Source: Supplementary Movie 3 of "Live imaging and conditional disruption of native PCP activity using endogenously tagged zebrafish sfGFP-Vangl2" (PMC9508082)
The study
The authors used CRISPR/Cas9 to put superfolder GFP on the zebrafish's own Vangl2, a core planar cell polarity (PCP) membrane protein, to film it live and to degrade it in chosen tissues.

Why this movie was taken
To follow Vangl2 in individual neuroepithelial cells of the developing spinal cord, alongside actin, including over cell division. vangl2-sfGFP donor cells injected with mCherry-LifeAct mRNA (filamentous actin reporter) were transplanted into an unlabelled wild-type host, so only donor cells are visible. Live confocal imaging at the 13-somite stage; dorsal plane, anterior to the left. Columns: mCherry-LifeAct (left, grey), sfGFP-Vangl2 (middle, grey), merge (right; LifeAct magenta, Vangl2 green). Rows: 13 µm maximum intensity projection (top), single confocal plane (bottom). Coloured arrowheads are marks added by the authors. The printed clock runs from 0 to about 16.5 min. Scale bar 5 µm.

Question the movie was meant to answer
Where is Vangl2 in these cells relative to actin, and does its distribution change over time or during cell division?

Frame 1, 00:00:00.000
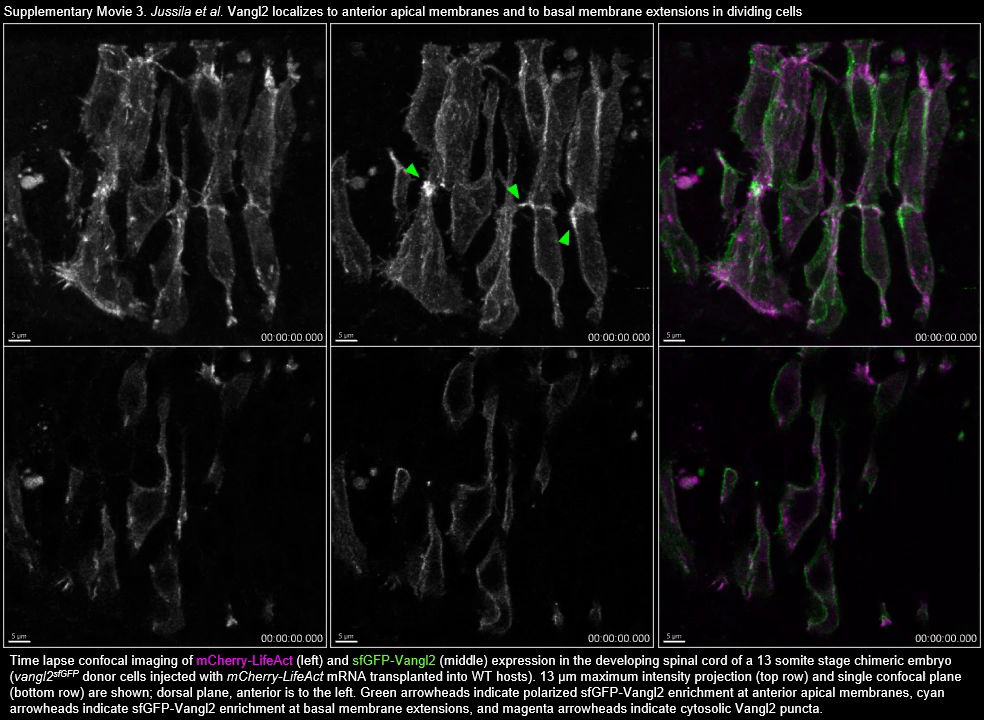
Neuroepithelial cells of the spinal cord are organising into a bilateral epithelium, with their apical ends meeting at the midline and their basal ends reaching the lateral edges of the neural primordium. Planar polarity adds a second axis, anterior to posterior. From other work, Vangl2 with Prickle occupies the anterior membrane, facing Frizzled and Dishevelled on the posterior membrane of the neighbour, and this asymmetry helps orient cell behaviour. Because sfGFP is on the native protein and the host is unlabelled, an isolated donor cell's anterior face can be told apart from the membrane of the cell ahead. The experiment asks whether this asymmetry holds as cells remodel and divide.

Polarity is already established in some cells: Vangl2 is concentrated where apical ends meet at the midline, and in the marked cells it is strongest toward the anterior corner, with weaker signal around the rest of the membrane. F-actin also marks the midline contacts, but it is rich in basal feet and their fine protrusions too, where Vangl2 is comparatively modest, so the two only partly overlap. Where donor cells overlap in the projection, bright Vangl2 could be two membranes added together. Most cells are elongated, and none is clearly in mitosis yet.

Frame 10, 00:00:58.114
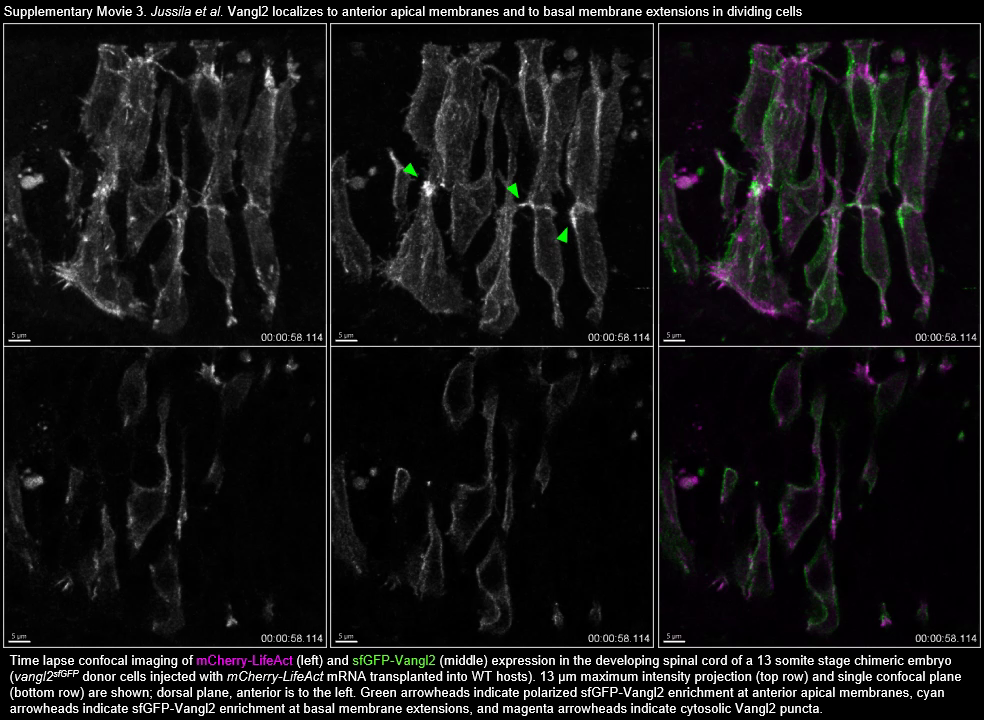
Neither the Vangl2 pattern nor the cells visibly change over this first minute. The Vangl2 concentrations at the anterior apical corners of the three marked cells keep their place and strength, midline contacts hold, and no cell rounds up for division.

This stillness is weak evidence for a stable polarity complex, though. Even the fine, actin-rich protrusions at the basal feet look the same, and in other cells such filopodia usually extend and retract within tens of seconds. Because even the fine speckle seems to repeat, the same acquired stack is probably being held while the clock runs, so neither actin dynamics nor Vangl2 persistence can be judged from this interval.

Even a true steady pattern would not mean that the molecules are fixed: Vangl2 could be exchanging by diffusion, endocytosis and recycling while its total at each membrane stays constant. Testing that would need photobleaching.

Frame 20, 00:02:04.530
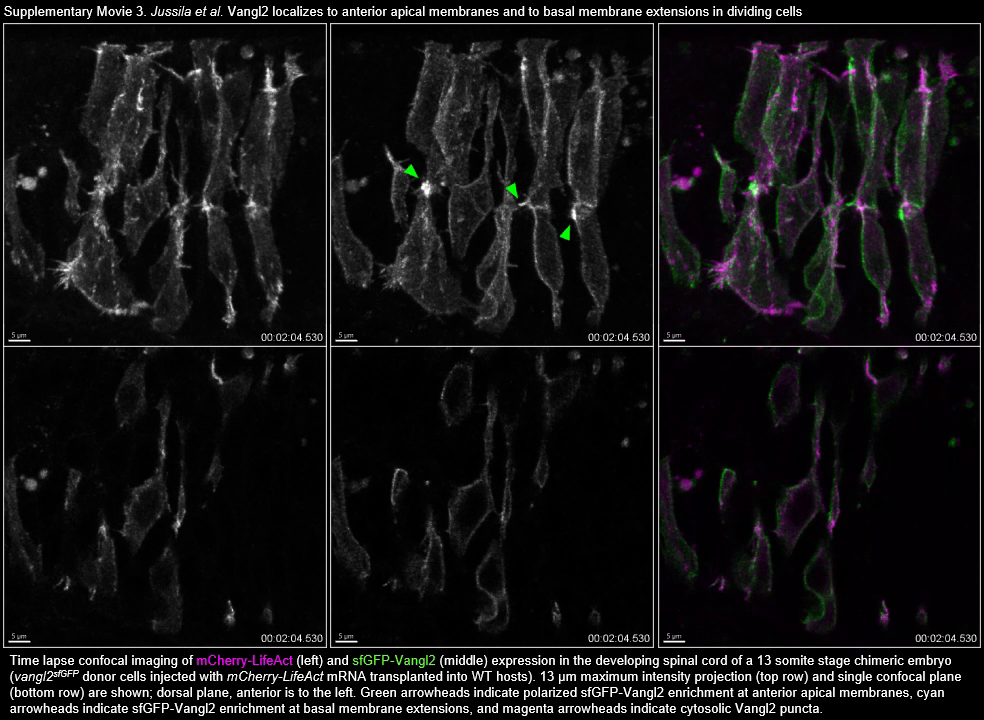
The cells are remodelling their actin-rich edges while keeping Vangl2 polarized. Between two successive stacks, about a minute apart, LifeAct is rearranged at several basal feet: in the single plane, one foot's splayed tuft is replaced by a single bent process, and filopodia on the broad anterior cell have changed shape and position. Arp2/3- and formin-driven assembly, with disassembly, probably underlies this, although a process moving through the focal plane could contribute.

LifeAct also becomes more compact at the two posterior midline contacts, perhaps as junctional actomyosin tightens. Vangl2 stays at all three marked anterior apical sites and looks more concentrated at the most posterior one. Its position therefore outlasts actin rearrangement over this minute, but clustering, new delivery or membrane folding could all explain the brightening.

The abrupt change followed by identical images supports the held-stack reading, so rates within the interval are unknown. No cell has rounded up for mitosis.

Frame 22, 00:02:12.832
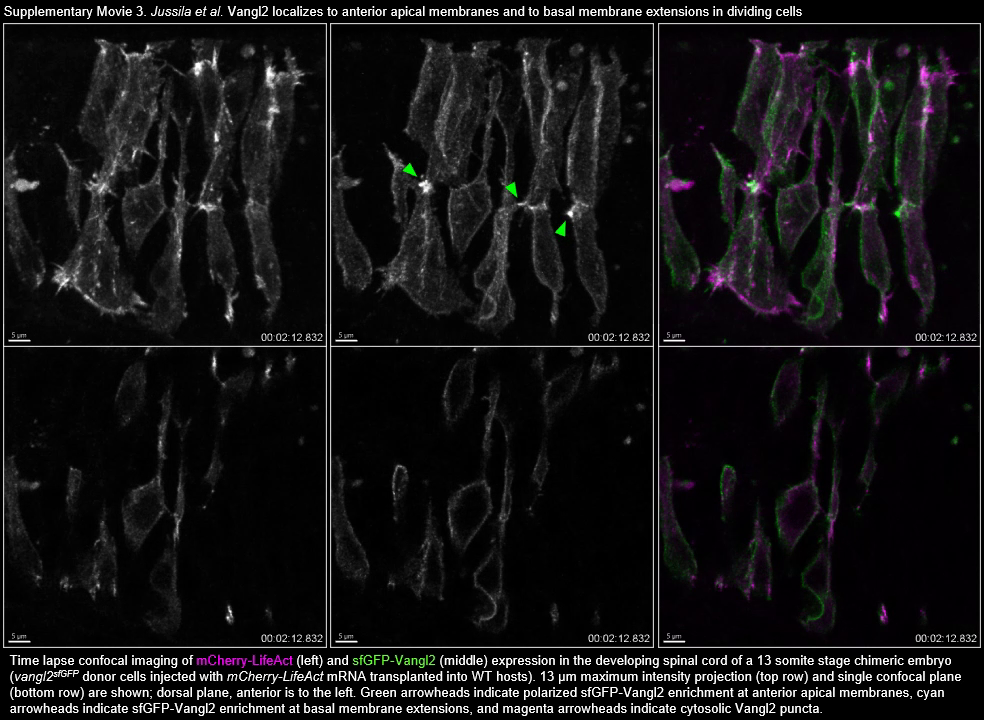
Actin at the midline contacts is turning over faster than the Vangl2 pattern. At the most posterior marked contact, LifeAct drops from a bright cluster to a faint line, yet Vangl2 remains concentrated at that cell's anterior apical corner. The contact just anterior keeps its LifeAct as a flatter band, and the most anterior one now carries a spray of short spikes. So the actin compaction I noted earlier was not a sustained tightening, at least at the posterior contact. Vangl2 therefore does not need a matching amount of F-actin to stay in place over this step; binding to PCP partners across the junction probably holds it there.

Filopodia are also remodelling: the broad anterior cell's basal fan becomes more compact, and a cell across the midline shows new spikes near its apical end. The clock advances only 8 s, but with held stacks the real gap is probably about a minute. No cell is rounding up.

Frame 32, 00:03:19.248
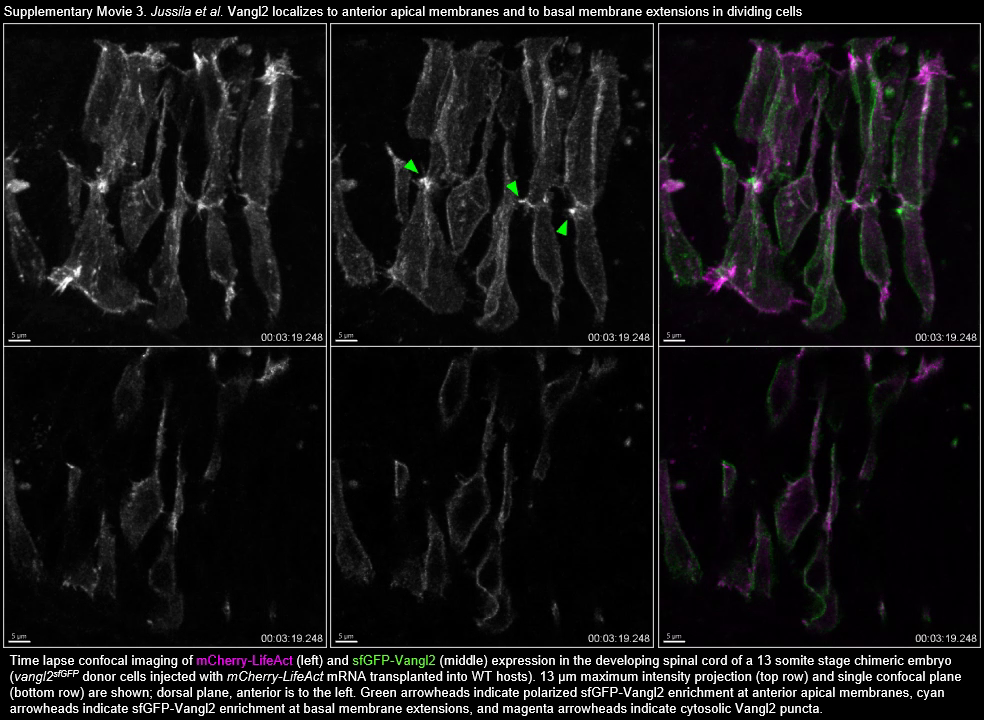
Actin keeps being rebuilt at both ends of these cells while Vangl2 holds its place, now across a third remodelling step. At the most anterior marked contact, the spray of LifeAct spikes has collapsed into a compact spot; at the middle one, the flat band has become a branched, star-like cluster. LifeAct stays low at the most posterior contact, so its loss there has lasted at least a minute. Vangl2 nevertheless remains enriched at all three anterior apical sites and is only slightly weaker at the most posterior, so it does not need a rapid return of F-actin to stay there.

In the broad anterior cell, LifeAct intensifies at the anterior corner of the basal foot while the rest of its edge dims. Actin assembly has probably shifted there, though Vangl2 shows no matching rise.

The polygonal midline cell shows new internal lines and spots in both markers, perhaps membrane folds or overlapping protrusions, but it has not rounded up. Updates arrive about every 66 s, so faster dynamics are missed.

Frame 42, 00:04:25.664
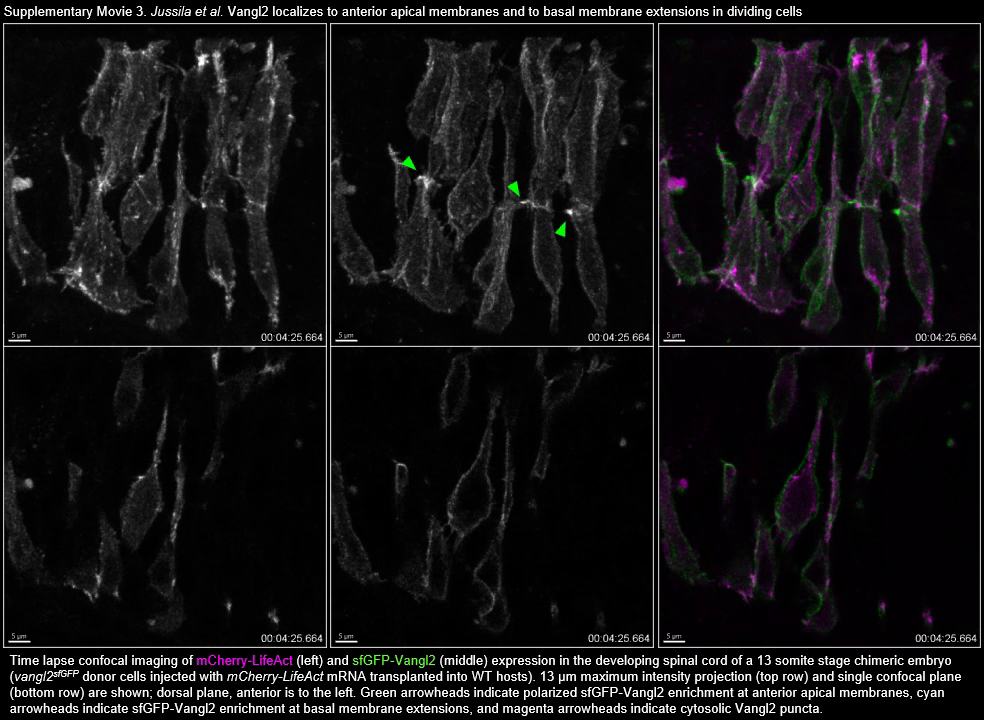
The midline polygonal cell is changing shape and may be preparing to divide. In the single plane its angular outline has become smoother, and the body now runs continuously into the process that reaches one lateral edge; the body is as wide as before, so the corners are filling out and the cell is not thinning. At the pole opposite that process, fine Vangl2-positive strands now appear between it and the broad anterior cell. LifeAct is faint in these strands, so their Vangl2 probably marks thin membrane extensions with little F-actin, perhaps tethers left as that pole withdraws. Because the two donor cells touch here, either could own the strands, and a focal shift could have revealed them. The cell has not rounded up.

Elsewhere, actin assembly is relocating again. The broad anterior cell's basal corner loses its dense LifeAct patch and regains scattered spots along its edges, so that shift was transient. LifeAct brightens at the most posterior cell's basal tip, while the middle contact's star shrinks to small spots. Vangl2 remains enriched at all three anterior apical sites, strengthening the case that its polarity outlasts individual actin structures. All this appears in one stack update, so the order is unresolved.

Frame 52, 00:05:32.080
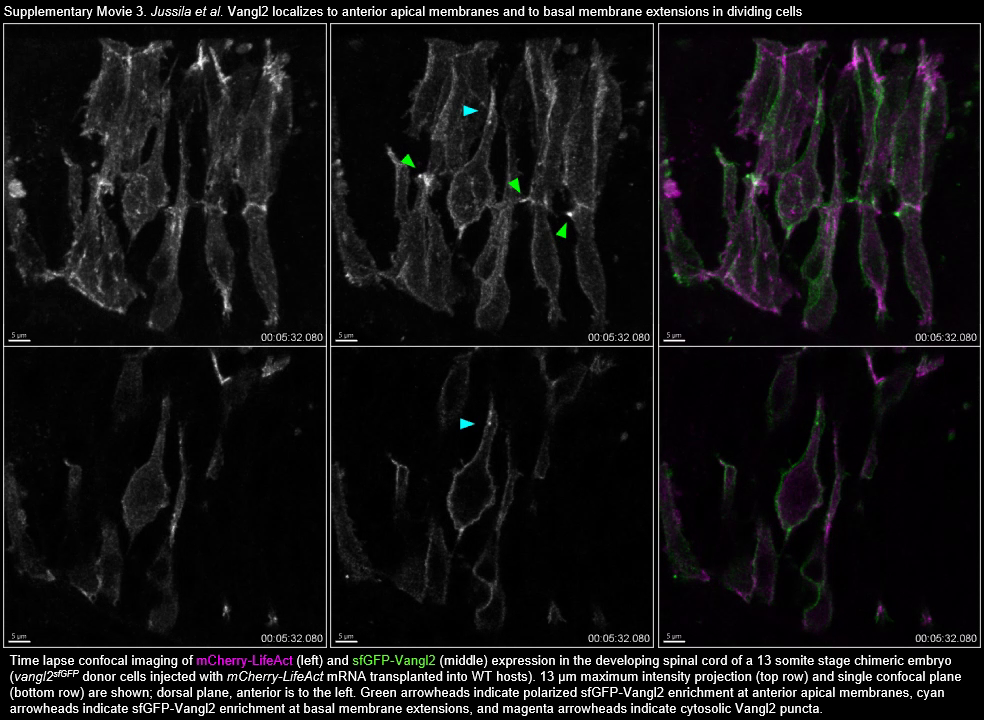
The midline cell is probably entering mitotic rounding. In one stack update its body becomes broader and smoother in the single plane, while a long process still tapers toward one lateral edge; the new mark identifies this process as the basal extension. The lines across the body persist in projection but not in the single plane, so they probably lie on the surface above or below it, as membrane folds would. The strands at the opposite pole have gathered into one short, Vangl2-rich tip with a faint thread beyond it, consistent with retraction.

Vangl2 is now concentrated in bright spots along the basal process while LifeAct there fades, so the enrichment does not follow F-actin. Membrane crowding as the process thins could explain it, as could active delivery or clustering. Neither chromosomes nor a spindle is labelled, so mitosis is inferred from shape.

Vangl2 persists at all three anterior apical sites. LifeAct meanwhile returns as a sharp band at the most posterior contact, spreads along the broad anterior cell's basal edge and brightens in forked basal protrusions of posterior cells across the midline.

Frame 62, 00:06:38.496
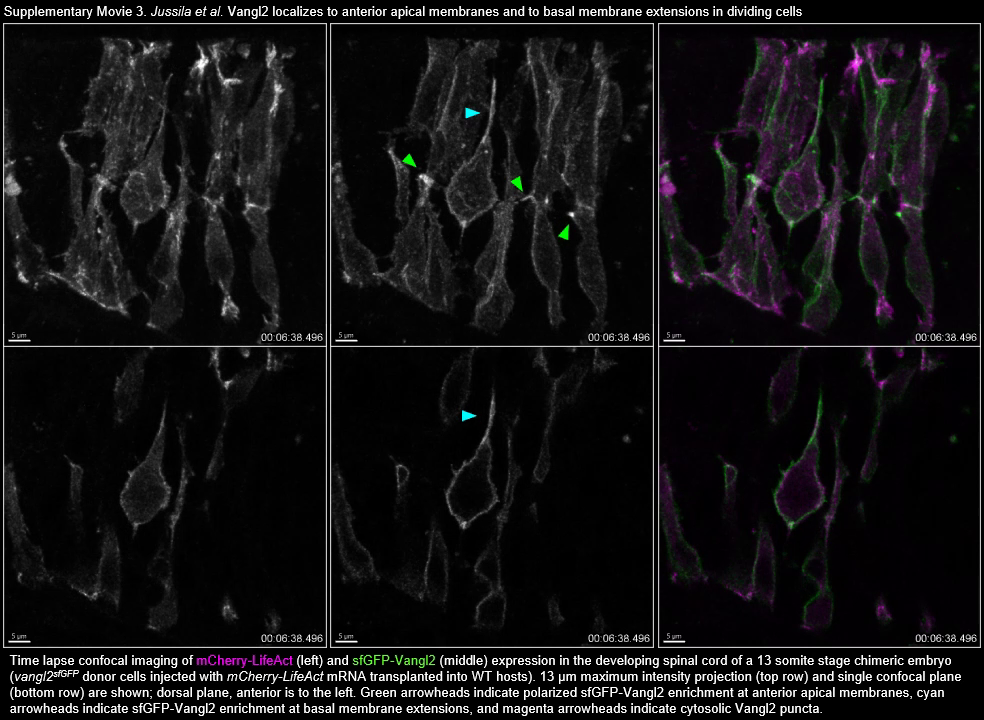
The midline cell is rounding further, drawing its cytoplasm into the body while keeping a slender basal process. In the single plane the body is wider and shorter, with a sharper shoulder where the process begins, and the strand at its opposite end is now a small Vangl2-rich point. This supports mitotic entry, though no chromosome marker confirms it.

Vangl2 has gone from separate spots to a nearly continuous bright line along the basal process. LifeAct has not been lost there: it brightens again along the inner part of the process and fades only toward the far end, so its dimming a minute ago was a fluctuation. Two membranes pressed closer than the microscope can resolve would add their signals, so thinning alone could produce much of the Vangl2 rise; a neutral membrane marker would be needed to show selective recruitment.

Vangl2 persists at all three anterior apical sites while the middle contact's LifeAct reorganises into spikes. The broad donor cell on the midline cell's basal side has pulled back much of its actin-rich anterior margin, leaving thin strands reaching anteriorly, probably retraction fibres or filopodia.

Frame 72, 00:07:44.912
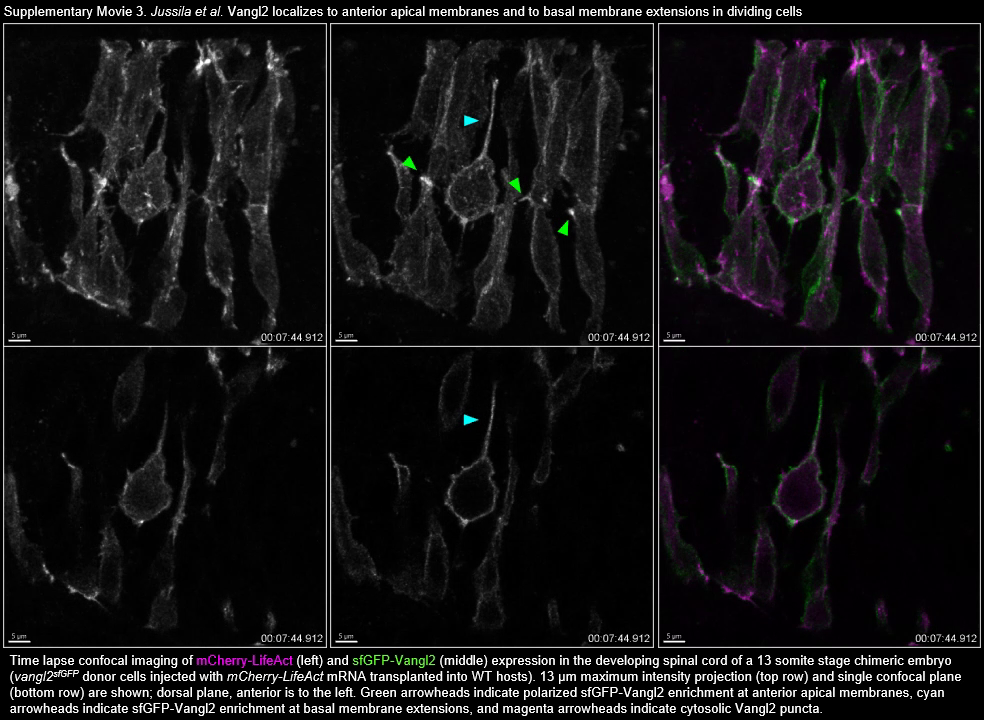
The midline cell is close to rounding up but still egg-shaped, about 1.4 times longer than wide and drawn out toward the basal process; most of its cytoplasm now sits in the body. The process leaves the body at a sharp neck, as expected if a stiffening cortex and rising internal pressure round the cell while basal attachment holds. The Vangl2-positive surface lines seen in projection give way to fine speckle, probably as membrane folds smooth out. LifeAct now forms short bright bars on the body that are missing from the single plane, so they probably lie at the cortex above or below it. Several fine spikes, likely retraction fibres, extend from the opposite end.

Vangl2 lines the whole process, while LifeAct is dimming from its far end inward and stays bright only near the neck. The doubled-membrane caveat remains for Vangl2.

Vangl2 persists at all three anterior apical sites, more weakly at the two posterior ones. The middle posterior cell's splayed basal LifeAct tuft has collapsed into a narrow process, without an obvious change in its apical polarity.

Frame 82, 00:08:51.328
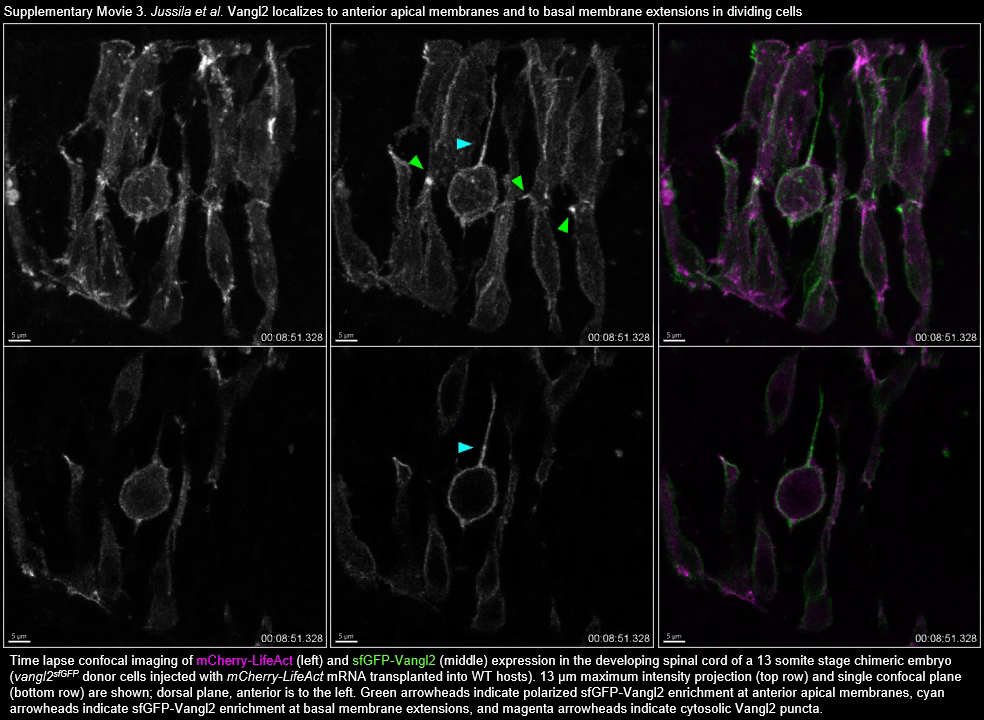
The midline cell has nearly completed its rounding, which fits mitosis more strongly. Its corners are gone, leaving a smooth outline in the single plane that is still about 1.25 times longer than wide, as expected when cortical tension evens out over a pressurised body. LifeAct shows a slightly more angular body than Vangl2, perhaps because it was recorded earlier in the stack. The LifeAct bars are gone, leaving scattered spots, so they were transient cortical bundles or folds. At the opposite end the spikes are fewer, but one thin thread still leaves a Vangl2-rich tip.

The neck has drawn back toward the midline while the basal process stays extended, so the process is longer and thinner, probably still tethered basally. Vangl2 lines it and is strong near the neck, while LifeAct along it drops sharply. Around the body, Vangl2 remains a fairly even rim, with no obvious anterior bias.

In neighbours, anterior apical Vangl2 persists: compacted to a spot at the most anterior site, weak at the middle one and bright at the most posterior. LifeAct there dims anteriorly, gathers into a cluster at the middle contact and loses its sharp band posteriorly, again without a matching Vangl2 change.

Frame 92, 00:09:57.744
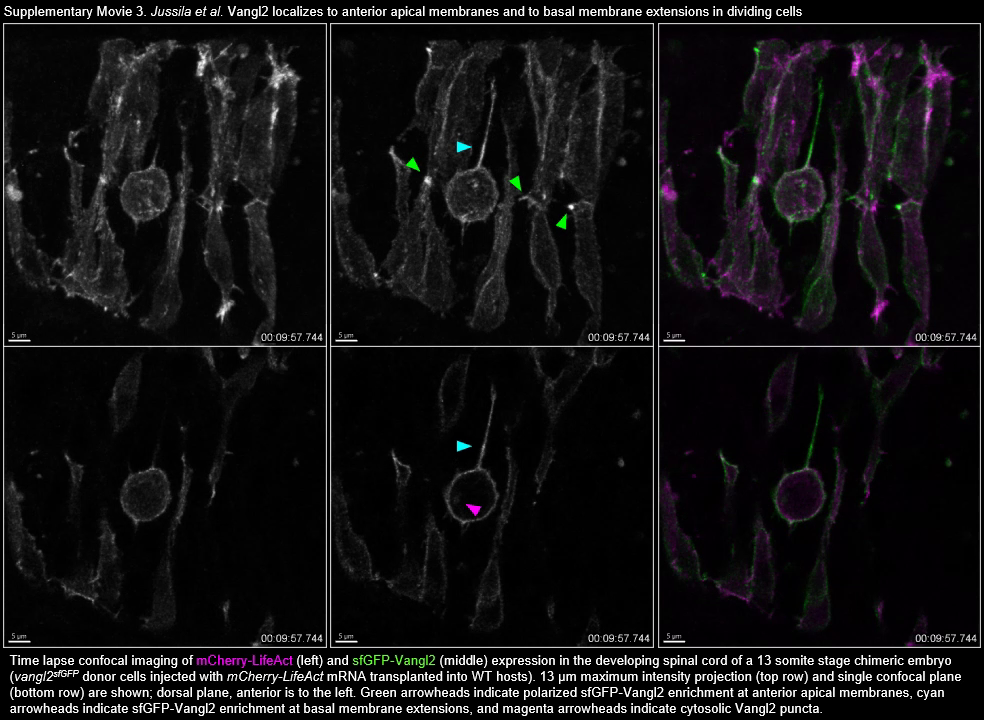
The rounded midline cell now holds some Vangl2 inside its cytoplasm as well as at its surface. In the single plane, faint spots marked by the authors as cytosolic puncta lie within the dark interior; projected spots alone could have been on the membrane above or below. They may be endocytic vesicles: in mouse skin, dividing cells internalise Vangl2 with Celsr1 in mitosis. New Vangl2 in secretory vesicles or fragmented Golgi would look similar. The rim and basal process keep strong signal, so there is no wholesale internalisation here. The body is rounder still, but shows no furrow.

LifeAct in the basal process has almost vanished from the single plane while Vangl2 stays continuous.

Among neighbours, the middle posterior cell's narrow basal process has bloomed back into a bright actin tuft, while its apical contact opens into spikes. Vangl2 persists at all three anterior apical sites, so polarity again survives actin rebuilding at both ends.

